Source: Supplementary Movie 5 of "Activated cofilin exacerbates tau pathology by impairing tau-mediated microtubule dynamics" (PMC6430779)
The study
The authors ask how the actin-severing protein cofilin relates to the microtubule-associated protein tau, using purified proteins, cells, mouse neurons, mice and C. elegans. In the worms they test whether RNAi against unc-60, the C. elegans ortholog of cofilin, affects movement in animals expressing human tau.

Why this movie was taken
It is one of three worm motility movies. This one shows C. elegans carrying a wild-type human tau transgene (hdEx82) fed bacteria with control RNAi (empty L4440 vector). The companions show N2 control worms on control RNAi (Movie 4) and hdEx82 worms on unc-60 RNAi (Movie 6). Per the methods, day-8 adults were moved to a fresh NGM agar plate, left 30 min, then recorded for 1 min at room temperature; speed was measured in body lengths per second. Single panel, transmitted-light view with no fluorescent marker described. No clock or scale bar is visible in the frames supplied; the frame interval and playback speed are not stated.

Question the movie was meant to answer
How do human tau-expressing worms on control RNAi move on the plate, in body bending and in displacement?

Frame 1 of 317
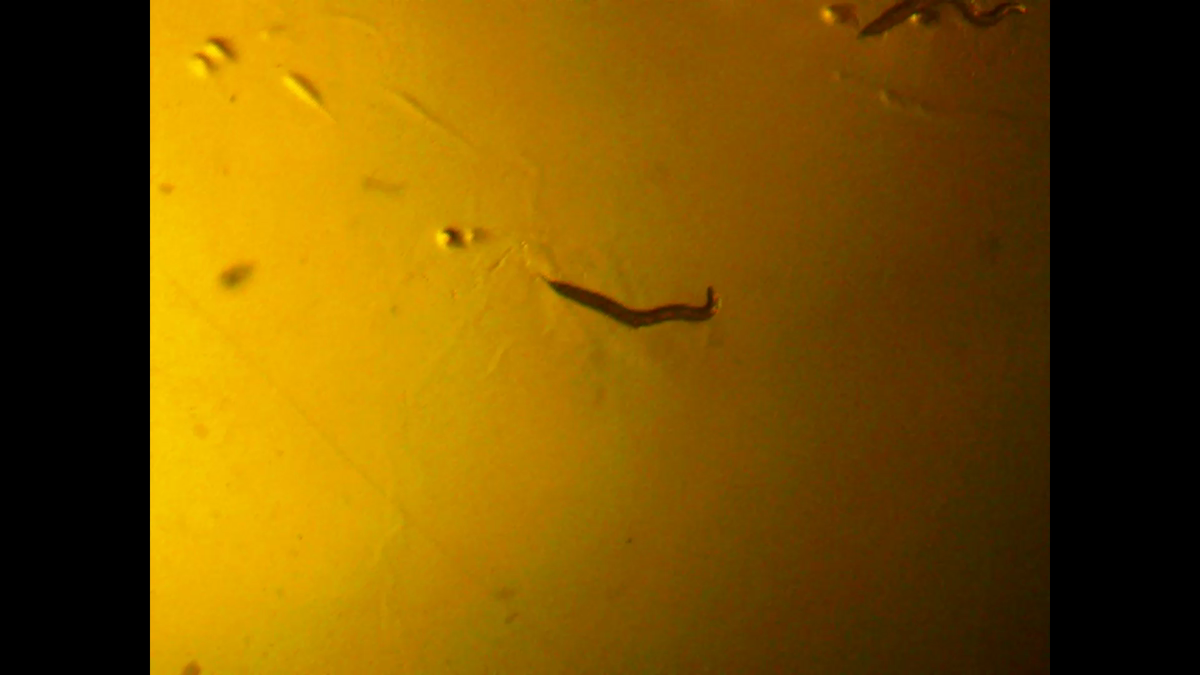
This adult worm moves by passing bends along its body: motor neurons of the ventral nerve cord excite body-wall muscle on one side, while GABA neurons relax the opposite side. The muscle pulls on the cuticle through its actin-myosin lattice, and the bends push against the agar to give thrust. Crawling therefore needs working neurons, neuromuscular junctions and muscle. Human tau binds microtubules, and in other worm models its expression impairs neurons and slows movement. Here the empty-vector RNAi leaves UNC-60 (cofilin) untargeted, so this movie supplies the tau baseline against which unc-60 knockdown is judged. Since unc-60 also serves muscle actin, motility alone cannot assign an effect to neurons.

At this moment the central worm holds an uneven posture: one shallow mid-body bend, a fairly straight half ending in a fine point, probably the tail, and a sharp hook at the blunter end, probably the head. A healthy crawler would usually show a more regular sinusoid, but a head sweep or turn could look the same. Faint marks in the agar cluster near the pointed end, possibly tracks from earlier movement. At least one other worm lies bent at the field's edge. A single frame cannot yet show whether either is travelling.

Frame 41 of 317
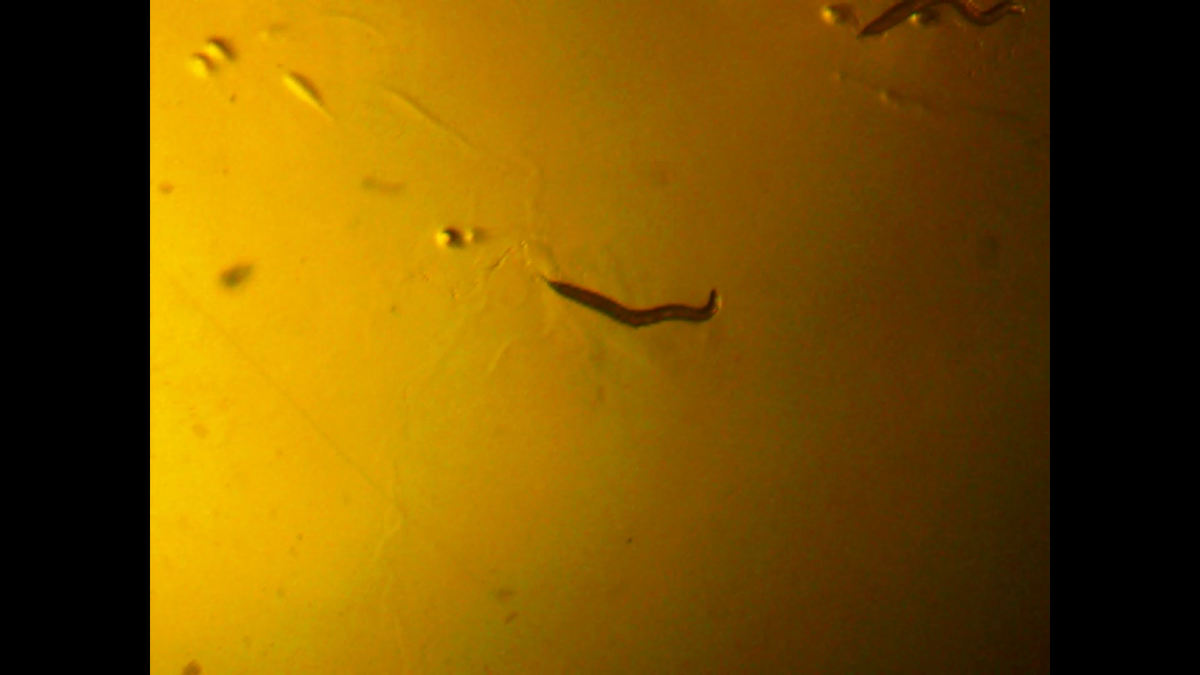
The worm moves only its head, and no bend passes into the body. The tip of the hooked end first curls more tightly, then opens until it points slightly outward, while the mid-body bend and the pointed tail hold their places, so net displacement is essentially nil. This small swing strengthens the earlier guess that the hooked end is the head.

In C. elegans, nerve-ring motor neurons drive head and neck muscle, while ventral-cord motor neurons drive the body; in crawling worms, stretch-sensitive coupling carries each bend backward. Here the head circuit and its muscles still work, but the body wave is either not triggered or not propagated. Tau-impaired cord neurons could explain that, as could day-8 muscle decline or an ordinary pause, and this stretch cannot separate them. The worm at the field's edge also keeps its posture, with at most a slight shift at one tip.

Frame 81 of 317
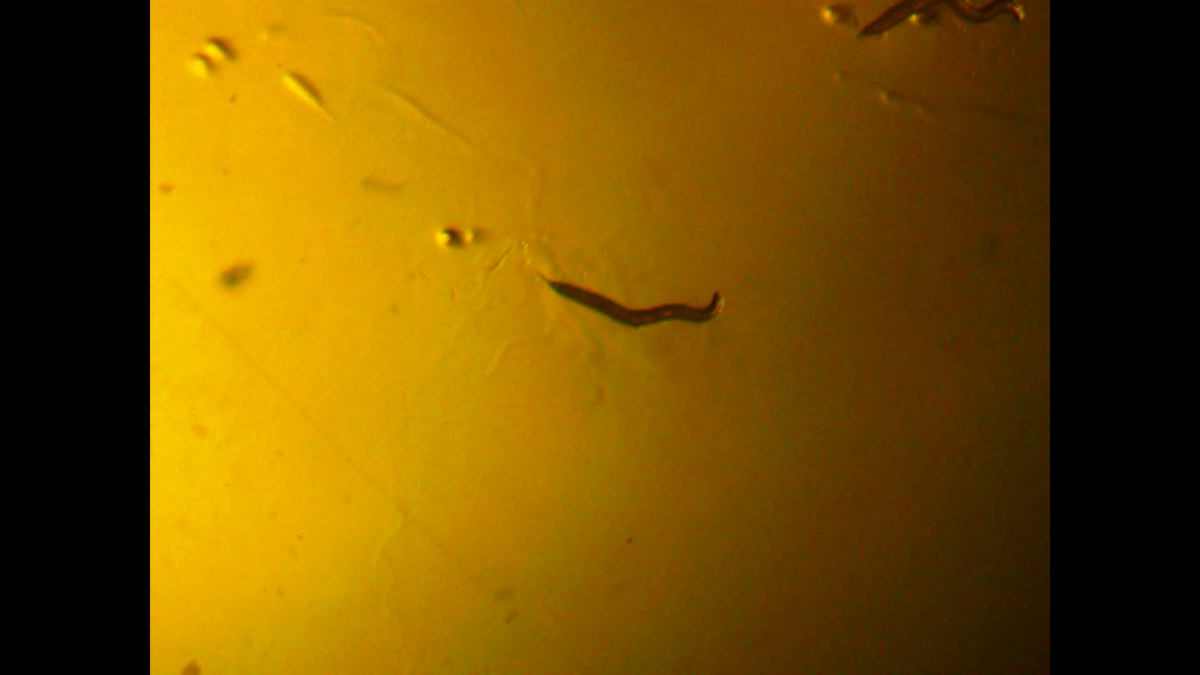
The worm stays parked: its body wall makes no new bend, and the mid-body curve and pointed tail hold their positions, so displacement remains essentially nil. Only the presumed head changes, its tip leaning slightly farther outward as the hook opens a little. This shift is small and slow, closer to a slight change in neck muscle tone than to the repeated side-to-side swings that normally lead forward crawling.

A held bend does not require rhythmic motor output. Steady muscle tone could maintain it, or the body could simply rest in place, gripped by the thin water film on the agar. The longer stillness makes a momentary hesitation less likely, but a longer rest, age-related decline and tau-impaired motor circuits all remain possible. The neighbour is more active: the end opposite its pointed tip, probably its head, turns from pointing outward to pointing down, and the bend behind it becomes slightly shallower, while its tail stays put. So neither visible animal is crawling, but both still bend their front ends; two worms cannot establish a tau effect.

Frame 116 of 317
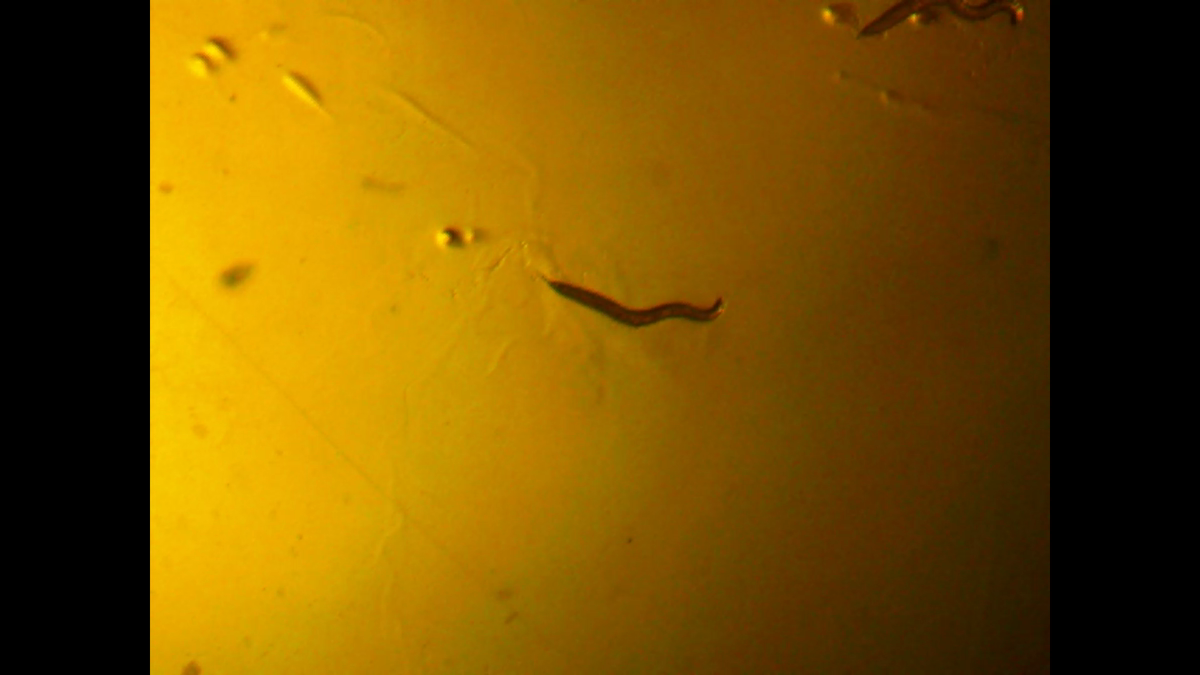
The worm's head and neck stay active while the rest of its body remains at rest. The presumed head keeps relaxing out of its hook in small, gradual steps, so its tip now sits lower and points more outward. The body just behind the neck may arch very slightly more, but the mid-body bend and pointed tail stay put, and the worm gains no ground. If a bend is starting there, it has not spread to mid-body.

The neighbour continues what it had begun: the end already turned down lengthens its downward bend slightly, while its tail and most of its visible body hold. Both animals therefore still have some working neurons and muscle toward one end, which argues against death or complete paralysis. Weak command drive to the ventral cord, poor wave propagation and stiff, aged body muscle could each produce this pattern. Tau could plausibly contribute to the first two, but only comparison with the N2 controls can test that.

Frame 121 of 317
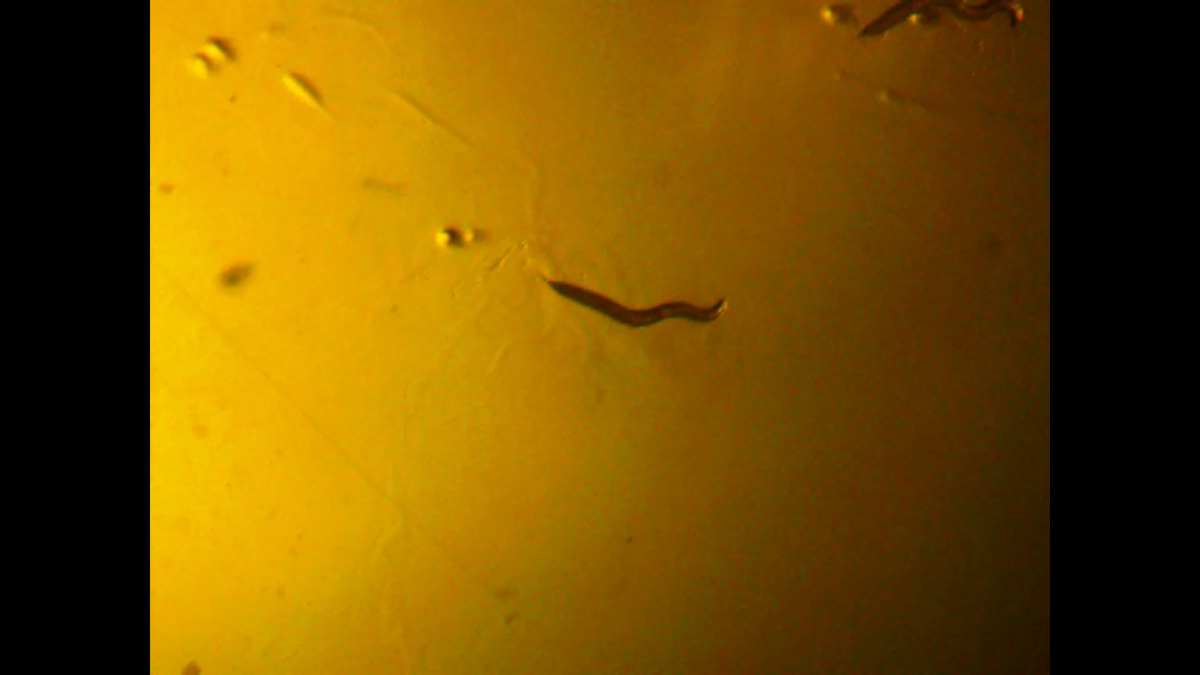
The worm stays at rest: it sends no bend into its body, and its mid-body curve and pointed tail stay where they were. The presumed head may lean outward by a trace, continuing its slow uncurling, but the shift is too small to count as a new head swing. The neighbour also holds its posture, including the end it had turned down.

This interval is only a few frames long, so it adds little evidence for a lasting motor failure. It does fit the earlier picture of small head adjustments separated by quiet spells, without the repeated head bending that would normally accompany forward crawling. Low motor drive at this moment is probably enough to explain the stillness. Whether that reflects tau, age or ordinary rest remains open.

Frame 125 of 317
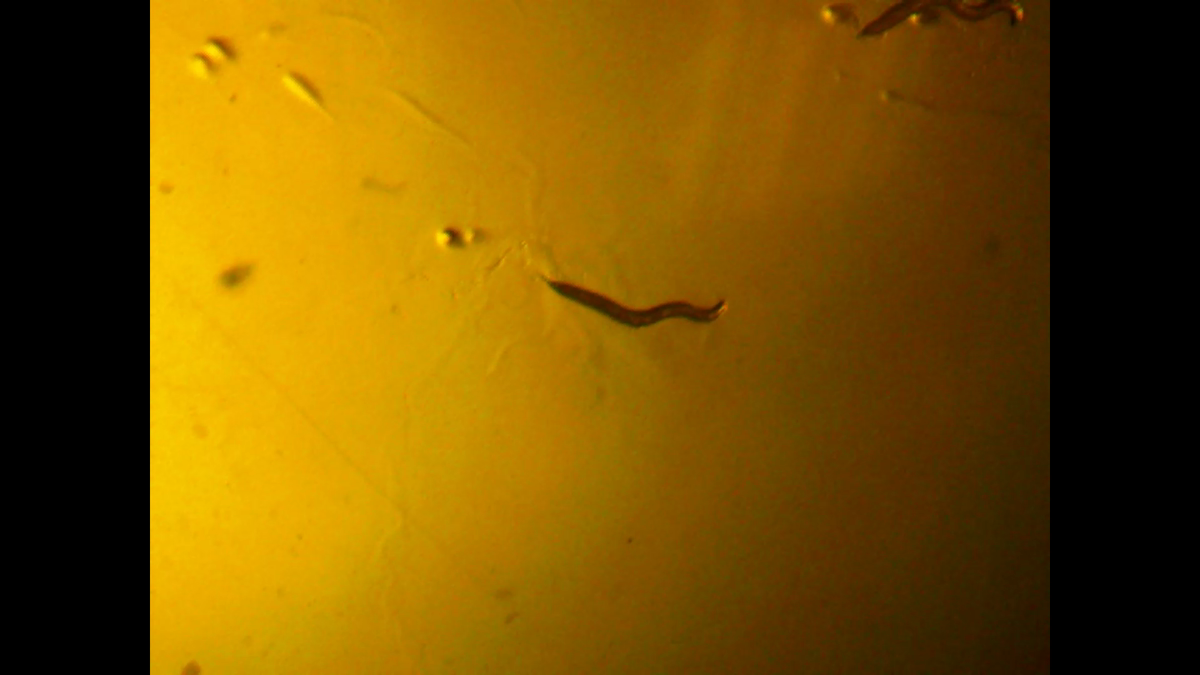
The worm remains at rest: its body-wall muscle produces no new bend, the mid-body curve and pointed tail stay in place, and the presumed head keeps its partly opened hook without a resolvable swing. The neighbour also holds its posture. The faint broad streaks that appear across the agar are a lighting change, not a sign of either worm moving.

Even the slow uncurling of the head has stopped or become too small to detect over these few frames, so head motor activity seems to come in intermittent small adjustments rather than a steady rhythm. So brief a quiet spell cannot distinguish low motor drive from tau-impaired circuits or aged muscle, but it adds no displacement to this tau-expressing animal's record.

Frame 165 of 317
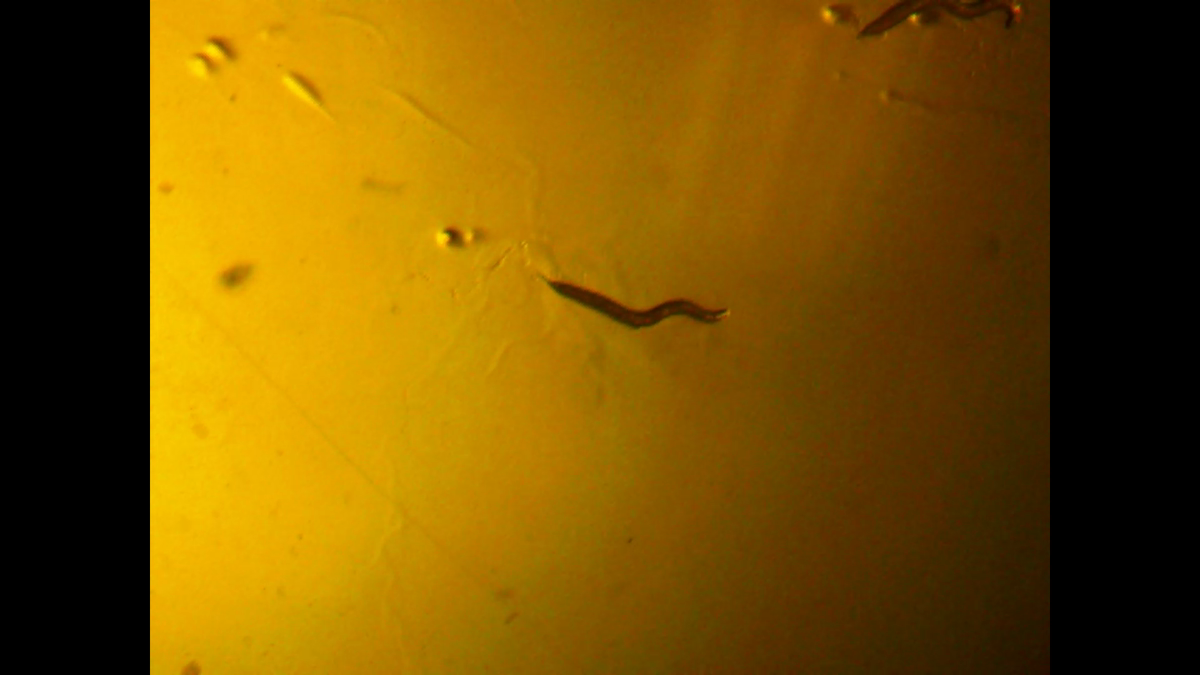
The worm keeps unbending its head, and the anterior body just behind the neck now takes part, while the posterior half stays at rest. The presumed head tip lowers steadily until the hook is mostly gone and it points nearly straight ahead. The opposite arch behind it becomes clearly more pronounced, its total bend growing from about 21 to 35 degrees, and the mid-body bend tightens slightly. The pointed tail holds position. The stop suggested in the last note was therefore brief.

Such a smooth, one-way change probably reflects a gradual shift in the balance of dorsal and ventral muscle tone, not rhythmic head bending. The arch lies roughly a quarter of the body length behind the nose, beyond the head muscle that the nerve ring alone controls, so ventral-cord motor neurons probably contribute. It does not travel toward the tail, so it gives no useful thrust or displacement. The neighbour likewise turns its active end down a little further without crawling. Both animals can thus still adjust anterior muscle; whether tau or age limits the body wave remains unresolved.

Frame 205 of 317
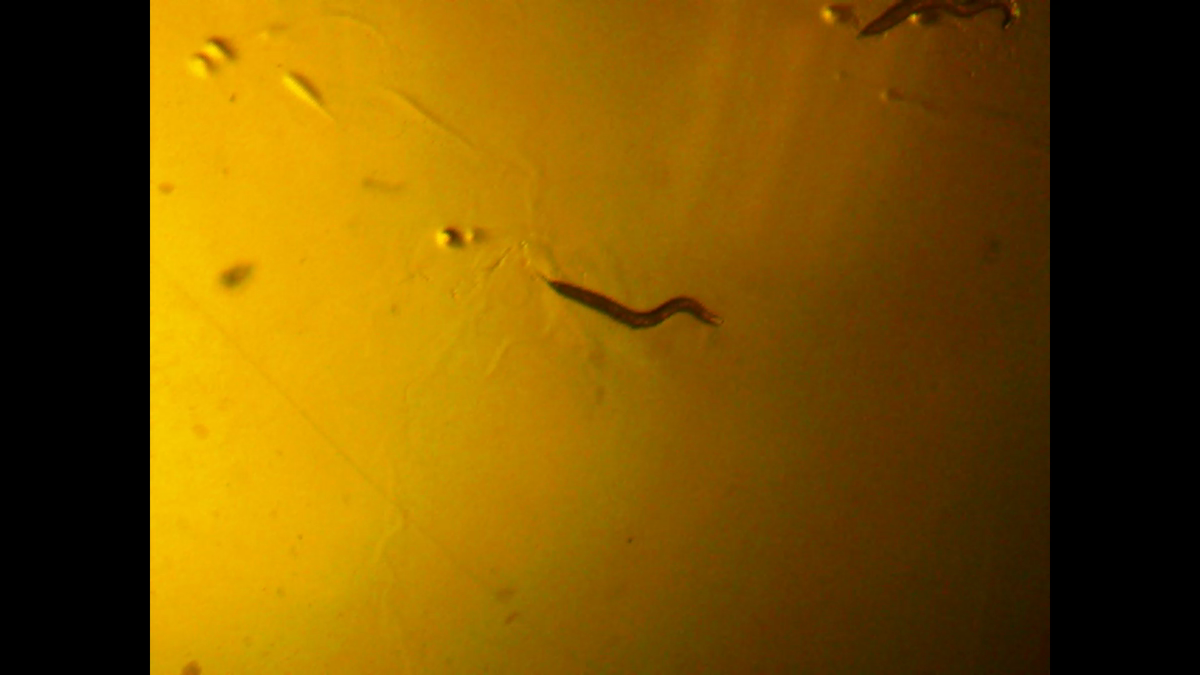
The worm carries its slow head swing over to the opposite side, and the bends behind it begin to move toward the head. The last of the hook disappears off the nose, the tip drops until it points clearly downward, and the arch behind the neck nearly doubles its bend, to about 65 degrees, while its centre moves forward by several percent of body length. The mid-body bend follows in the same direction, by about 4–5 percent. The pointed tail stays put, so the worm gains no ground.

Muscle on the inner side of the arch is probably shortening while the opposite side relaxes, so an active bend now seems more likely than mere relaxation of the hook. In C. elegans, bends pass from head to tail in forward crawling and from tail to head in backward crawling [PMC5780044], so this shift has the direction of a reversal wave. It could be a weak, slow reversal programme in the front half of the body, or the mid-body being levered passively as the head swings. The posterior half does not join in, which would explain the lack of thrust. The neighbour draws its hooked end in slightly while the bend behind it becomes shallower.

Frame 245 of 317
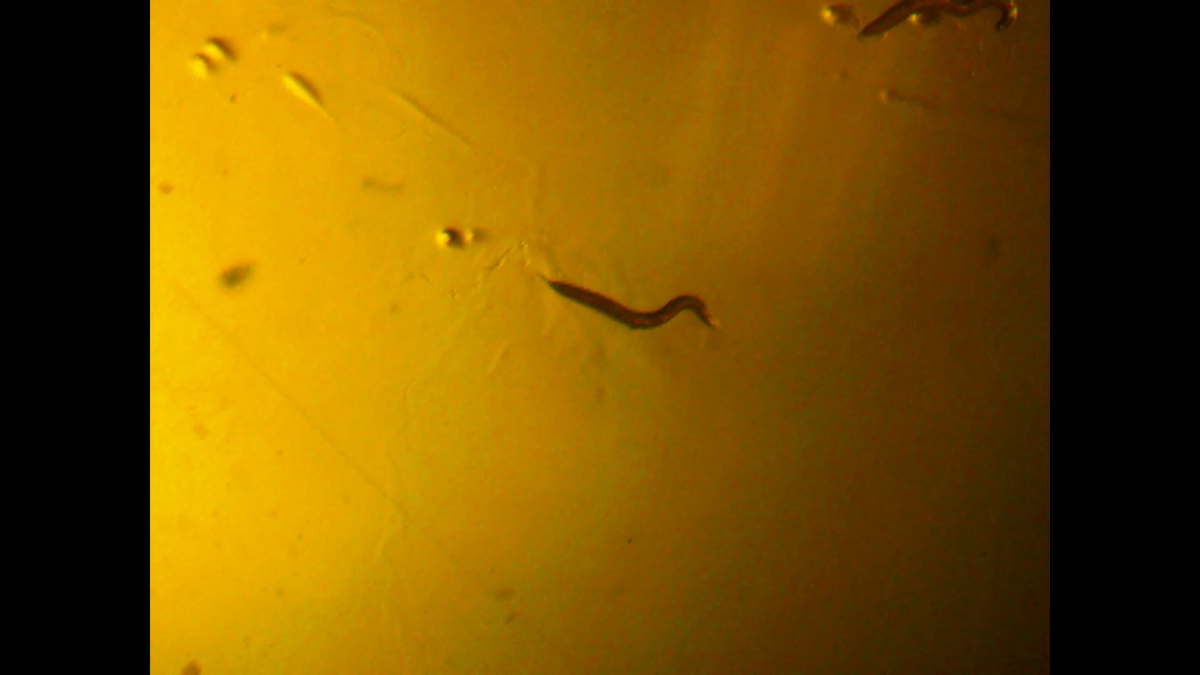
The worm deepens its head bend in the same direction: the presumed head tip keeps dropping in small steps and draws slightly closer to mid-body as the anterior arch tightens, from about 65 to 90 degrees. This continuation strengthens the reading of an active bend, probably held by growing contraction along the inner side, since simple relaxation of the old hook need not carry the head so far to the opposite side.

The arch and the mid-body bend both creep another one to two percent of body length toward the head, and the mid-body bend deepens slightly, while the posterior half and pointed tail do not move. The worm therefore passes no bend backward and gains no ground. Its one-way swing has now taken more than 150 frames. In the companion N2 movie one full head-bending cycle takes about 75 frames, so if the frame interval is the same, this worm's motor output is several times slower as well as failing to reach the tail; tau and day-8 age both remain possible causes. The neighbour curls its end slightly farther inward without crawling.

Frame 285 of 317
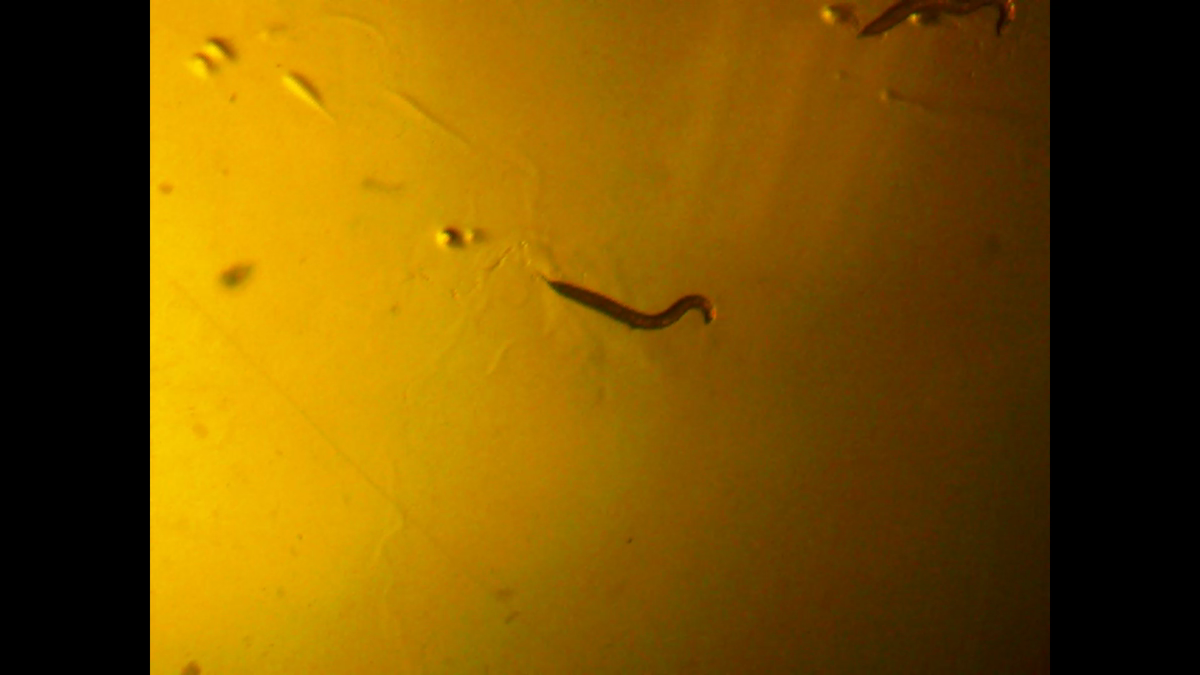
The worm completes its slow head swing, curling the presumed head into a hook on the side opposite to where it began. The tip turns from pointing down and outward to pointing straight down by about the middle of the interval, then tucks slightly inward. Across the movie so far this amounts to roughly half of one head-bending cycle, so the head can bend to both sides but has not shown a repeating rhythm.

The hook forms as the anterior arch moves headward by about 5 percent of body length, and the mid-body bend moves forward by about 4 percent behind it. The two opposite bends thus travel together toward the nose, a slow, partial wave in the direction of backward crawling, while no bend travels toward the tail. The posterior half stays straight and the tail holds its place, so the worm gains no ground. Such a coordinated shift implies that ventral-cord motor neurons and mid-body muscle can still act, unless the head is simply pulling the mid-body along; tau, age or low drive could limit its speed and reach. The neighbour extends its active end slightly downward, also without crawling.

